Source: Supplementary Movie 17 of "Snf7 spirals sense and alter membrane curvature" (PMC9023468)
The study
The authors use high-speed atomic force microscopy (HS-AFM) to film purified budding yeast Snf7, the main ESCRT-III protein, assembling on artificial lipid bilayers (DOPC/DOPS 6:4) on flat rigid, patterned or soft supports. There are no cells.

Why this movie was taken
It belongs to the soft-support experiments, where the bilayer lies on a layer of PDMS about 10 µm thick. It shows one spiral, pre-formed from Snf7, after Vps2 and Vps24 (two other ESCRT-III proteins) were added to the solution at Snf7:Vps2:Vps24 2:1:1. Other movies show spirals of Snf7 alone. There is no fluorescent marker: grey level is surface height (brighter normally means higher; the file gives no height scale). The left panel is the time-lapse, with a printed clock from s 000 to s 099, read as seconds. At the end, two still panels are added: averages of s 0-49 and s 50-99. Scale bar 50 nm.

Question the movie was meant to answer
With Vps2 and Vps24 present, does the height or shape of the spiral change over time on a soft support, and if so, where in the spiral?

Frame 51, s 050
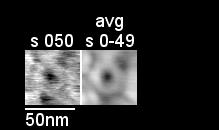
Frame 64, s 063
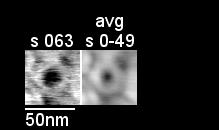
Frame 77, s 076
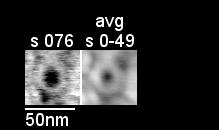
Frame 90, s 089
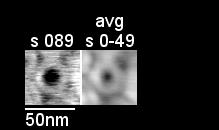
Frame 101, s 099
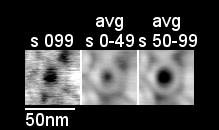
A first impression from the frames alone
The spiral centre drops in one step, widens over about 4 s, then holds for at least 45 s. Frames: the opening is small and shallow at s 051-053, near the darkest display level at s 054, about 16-19 nm wide by s 058, and never recovers by s 099. Turns beyond about 12 nm keep their height in the second average. Inference: a fast step followed by a plateau fits a switch between two stable shapes of an elastic spiral (buckling with the bilayer into soft PDMS) better than gradual disassembly. Snf7-alone spirals in companion movies also drop, so the movie does not assign the cause to Vps2 and Vps24; the long dwell could reflect stabilisation by them.

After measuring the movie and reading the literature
Protein spiral's centre drops quickly and stays down
The middle of one small membrane-remodelling protein spiral sinks within about six seconds, halfway through the film, and stays down to the end; this is the buckling event the authors describe and plot, and spirals without the two partner proteins do much the same.

The spiral in Movie 17 keeps a small, shallow opening until s 053, then its centre darkens to the display limit and stays there until the film ends at s 099. The change is local: the ring at 12-18 nm, the surround and the line noise do not follow it. The opening, about 7 nm at a fixed grey level, is 13 nm at s 054-055 and 16-17 nm by s 058. This is 1 of 1 spiral.

The word 'step' goes too far. The centre is clipped at black, and a six-frame ramp clipped in the same way passes for a step in 17, 6 or 8 of 30 simulated runs, depending on depth. Annuli that are less clipped favour a ramp over about s 52-58, strongly at 5-7 nm and weakly further out. The safe statement is that the change takes at most about six seconds. Whether the hole kept deepening afterwards cannot be read; the rim certainly fluctuates more than before.

The best reading is buckling of the innermost turn, with the bilayer, into soft PDMS. That is inferred, since no ring is resolved at the bottom, and loss of the inner turn would look similar in this film. Snf7-only spirals drop in 4 of 4 companion films, and one drops and returns four times, which disassembly would hardly do. The centre also becomes darker than the gaps around the spiral. A switch between two stable shapes remains plausible for Snf7 alone but is not tested by one one-way event.

Stabilisation by Vps2 and Vps24 is not supported. Against the 46 frames seen here, a Snf7-only spiral stays down for 91 frames in Movie 14 whatever the settings, and probably for 129-185 in the noisy Movie 15. Movie 13 is uncertain (5-78, median 47.5) and Movie 16 is shorter (2-28). The only other film with the partners, Movie 12, shows no transition. With one spiral the question stays open, and clocks and figure time bars disagree for Movie 16.

The paper reports the event in its text, plots this spiral in Fig. 8f-g and the Snf7-only time courses in Fig. 8b-c, and raises stabilisation in the Discussion. Simulations of buckling ESCRT-III spirals also exist. What is left is minor: the timing of one drop, and an average panel that includes four frames from before it. The finding is real, ordinary for this paper and already explained there.

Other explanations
(1) Loss of the innermost turn, or of a protein plug, so the tip reaches deeper: about 22%. For: one-way here, wider opening, no ring seen below, and about 2 nm is not large. Against: Movie 16 returns repeatedly, though that is another spiral without partners; centre darker than nearby gaps, though narrow gaps may read too shallow. (2) Bilayer defect under the centre: about 5%, neither shown nor excluded. (3) Tip, setpoint or display change: about 3%. Ring, surround and line noise are steady; setpoint unknown. (4) Slow drift through s 054: rejected (flat slopes; 16-frame clipped ramps seldom mimic it).

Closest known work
PMC9023468 (source, opened): the same spiral and event, described and plotted; what is left is only frame-by-frame timing and a rough dwell comparison. PMC6806514 (opened at passages): simulated flat spiral buckles membrane when filament tilt changes; same theme, no experiment, no dwell times. Search openings only, not opened: PMC9612822 (modelled staged copolymers), PMC7260168 (ESCRT-III helical membrane tubes, end states), PMC4073282 (conical spirals in cells, static).

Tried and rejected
A one-frame step as established: withdrawn, clipping can produce it from a 6-frame ramp. Centre-before-rim order: withdrawn, same reason. 'Three of four Snf7-only movies dwell as long': narrowed to one clear, one probable, one uncertain, one shorter after varying centre and radius. Slow drift, global display change and duplicated live frames: rejected. A black-pixel count inflated by border rows was redone.

